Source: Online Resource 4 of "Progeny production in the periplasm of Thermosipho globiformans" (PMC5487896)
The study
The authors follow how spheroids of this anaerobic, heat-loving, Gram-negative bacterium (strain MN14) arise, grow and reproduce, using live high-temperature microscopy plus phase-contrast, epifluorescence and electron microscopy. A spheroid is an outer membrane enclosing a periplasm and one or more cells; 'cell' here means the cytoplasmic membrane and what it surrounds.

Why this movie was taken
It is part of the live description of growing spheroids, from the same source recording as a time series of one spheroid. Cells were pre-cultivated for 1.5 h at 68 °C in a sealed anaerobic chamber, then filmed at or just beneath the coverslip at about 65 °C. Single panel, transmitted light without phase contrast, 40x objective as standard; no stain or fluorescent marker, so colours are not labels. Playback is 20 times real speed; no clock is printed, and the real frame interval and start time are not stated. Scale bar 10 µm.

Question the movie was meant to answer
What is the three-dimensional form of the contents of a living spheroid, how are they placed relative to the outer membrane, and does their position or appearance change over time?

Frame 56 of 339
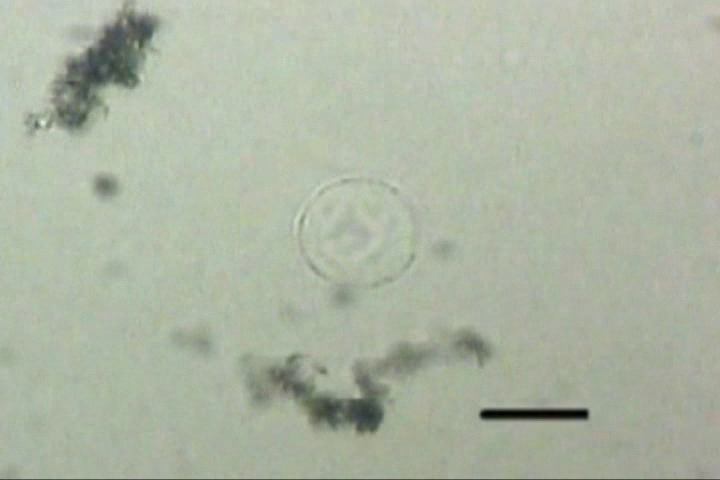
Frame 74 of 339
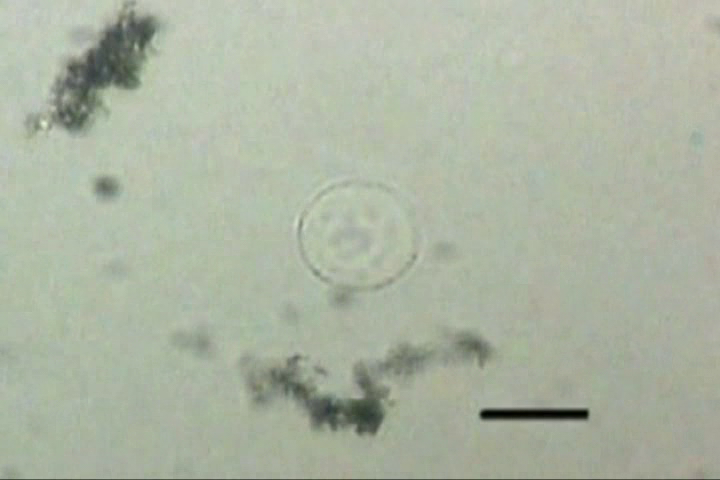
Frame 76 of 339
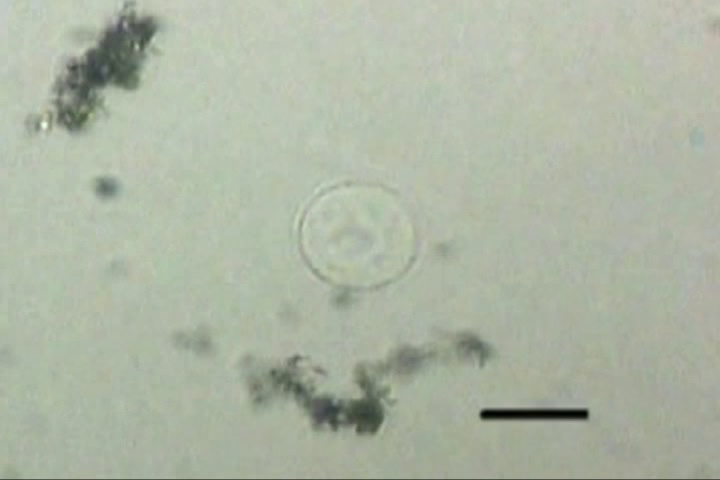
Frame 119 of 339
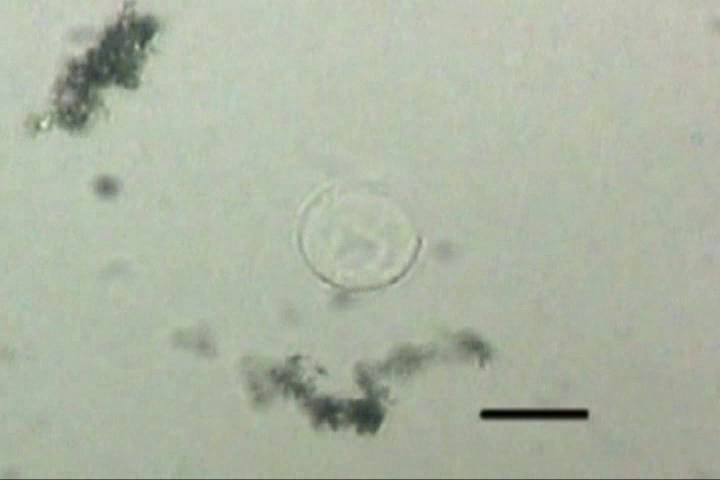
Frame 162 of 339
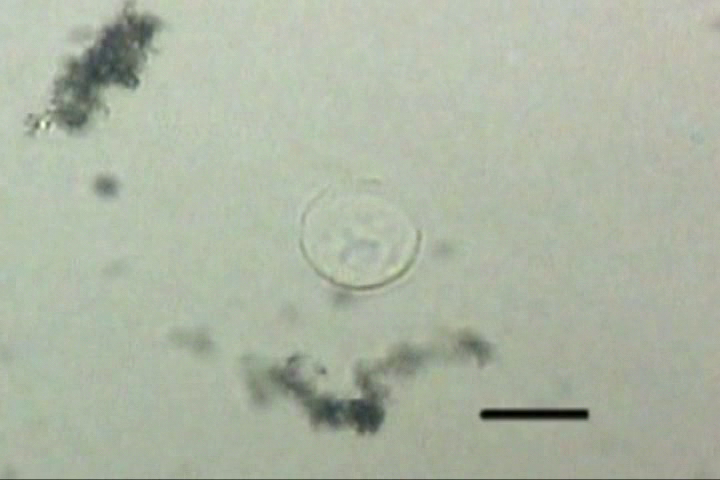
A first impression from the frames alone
The cytoplasmic lining carries a fixed pattern of patches separated by pale bands. In frames 56-107 a central dark patch is surrounded by several smaller patches with pale bands between them. The pattern keeps its arrangement through pauses and turns, and the central patch can be followed as an arch to the end. Loose cells in a fluid periplasm should shift relative to one another. A connected, perforated or net-like cell fits, and so does a set of cells joined in fixed positions. Bright-field contrast cannot say which tone is cytoplasm, so the cause is inferred. If it is one cell, its shape is very unusual for a rod-forming bacterium.

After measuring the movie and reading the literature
Spotted cell lining moves as one piece
In one filmed balloon-shaped heat-loving bacterium, a central arch and the smaller dark spots around it largely keep their places relative to one another while the lining slides and turns, so they are joined or fastened rather than floating freely, but what the spots are made of is unknown.

A spheroid of Thermosipho globiformans is an outer-membrane balloon holding one or more cells. The first reader saw dark patches separated by pale bands on the cell lining and said they keep their arrangement. In this one spheroid, they do; what they are was not testable.

The patches are far above noise: independent halves of the frames reproduce them at r = 0.99, at about six times background contrast, without stage drift. As the lining slides and turns, an unmoved template loses all agreement, yet one shift and turn restores r = 0.86-0.96 in 17 of 17 windows from frame 14 to 250. In 9 of 10 windows this beat every mirrored or turned control. With the central arch masked, the outer patches still fit at 0.88-0.94 in 9 of 10. Followed singly, eight features travel 0.8-2.2 um while 28 spacings vary by a median of 0.15-0.30 um.

Some measurements went against this. Two fits failed (one whole, one arch-masked), probably through the optimiser. Three of six outer tracks stop near the fast turn, so constancy across it rests on three outer patches, two arch points and pose-based matching. One pair, LR-R2, changed by up to 29%. Agreement falls to 0.81 at 260-266. Curved-surface fits were unreliable, so the layer's curvature is not measured.

Constant spacing argues against cells loose in fluid periplasm. It does not choose between one cell with internal or surface relief and small cells stuck to the inner outer membrane, which the paper itself describes, if membrane and dish turn together. I favour one dish-shaped cell (about 60%), because side views are unbroken, a sectioned dish cell lacks septa, and a lip-shaped stain on another spheroid resembles the central arch. But that stain shows no outer spots. A net-like or perforated cell is possible and unproved; bright-field tone cannot say which shade is cytoplasm.

The view is already in print. Fig 3a at 393.0 min looks by eye like frames 56-60, beside a drawing of a dish with several nucleoid pieces. The text names only the lip and says movement revealed the 3D form. The outer patches and their constancy are unremarked. Enlarged spheroplasts with many vacuoles and L-forms with membrane-born vesicles are related kinds.

None of four other opened movies offers a comparable view. Verdict: a measured addition to a structure the paper already shows. Optical sections with DNA and membrane dyes would decide its identity.

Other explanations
1. Satellite cells or arrested progenies stuck to the inner OM (about 25%). For: the paper describes both (Fig 4d), and they too would ride rigidly. Against: outer spots keep their place relative to the arch, which requires dish and OM to turn together; not tested.
2. Several cells joined edge to edge (about 10%). For: multi-cell spheroids in Figs 4e, 5b. Against: single crescent in side view; the authors no longer see elongated cells after dish formation. The authors themselves do not exclude fusion from several cells.
3. Perforated or net-like single cell (a subset of the 60%; about 10%). For: dark islands in a connected pale mesh. Against: no section in Fig 5 shows a perforated sheet; tone could be reversed.
4. Optical artefact: defocus halo, compression, camera pattern (about 5%). For: pale rings round the arch could be halos. Against: pattern moves with the lining while the OM outline stays put; present in all colours. No focus series exists.
5. Cells loose in fluid periplasm: not supported; they would be expected to change spacing, and 28 tracked pairs have a median SD of 0.15-0.30 um, with the one exception LR-R2.

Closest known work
Nearest is the source itself, PMC5487896 (opened): same spheroid, same view, one dish cell with a lip-shaped nucleoid, satellite cells on the OM. Left as new: the measured constancy of the outer patches in this one spheroid. PMC7264237 (opened, passages): enlarged Lelliottia amnigena spheroplasts with large periplasm and many small cytoplasmic vacuoles; a possible likeness, different organism and induced state. PMC3368840 (opened, passages): Listeria L-forms forming vesicles along the mother-cell membrane; Gram-positive, no OM. PMC6395878 (opened, passages): MN14 genome, no relevant morphology found. PMC5123018: abstract in search only. The 2011 and 2012 Kuwabara papers were not found in the open collection and not read.

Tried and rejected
OM fits with a wrong centre discarded, redone in a check. Curved-surface rotation fits inconclusive (optimiser missed the identity for the template), so dropped, and my earlier statement that a flat plate 'fits as well' is withdrawn as a test of shape. OR3 spheroid examined, no pattern. Camera, compression and static-ring explanations largely rejected by motion and colour. LR-R2 spacing change not claimed as real motion, nor excluded.

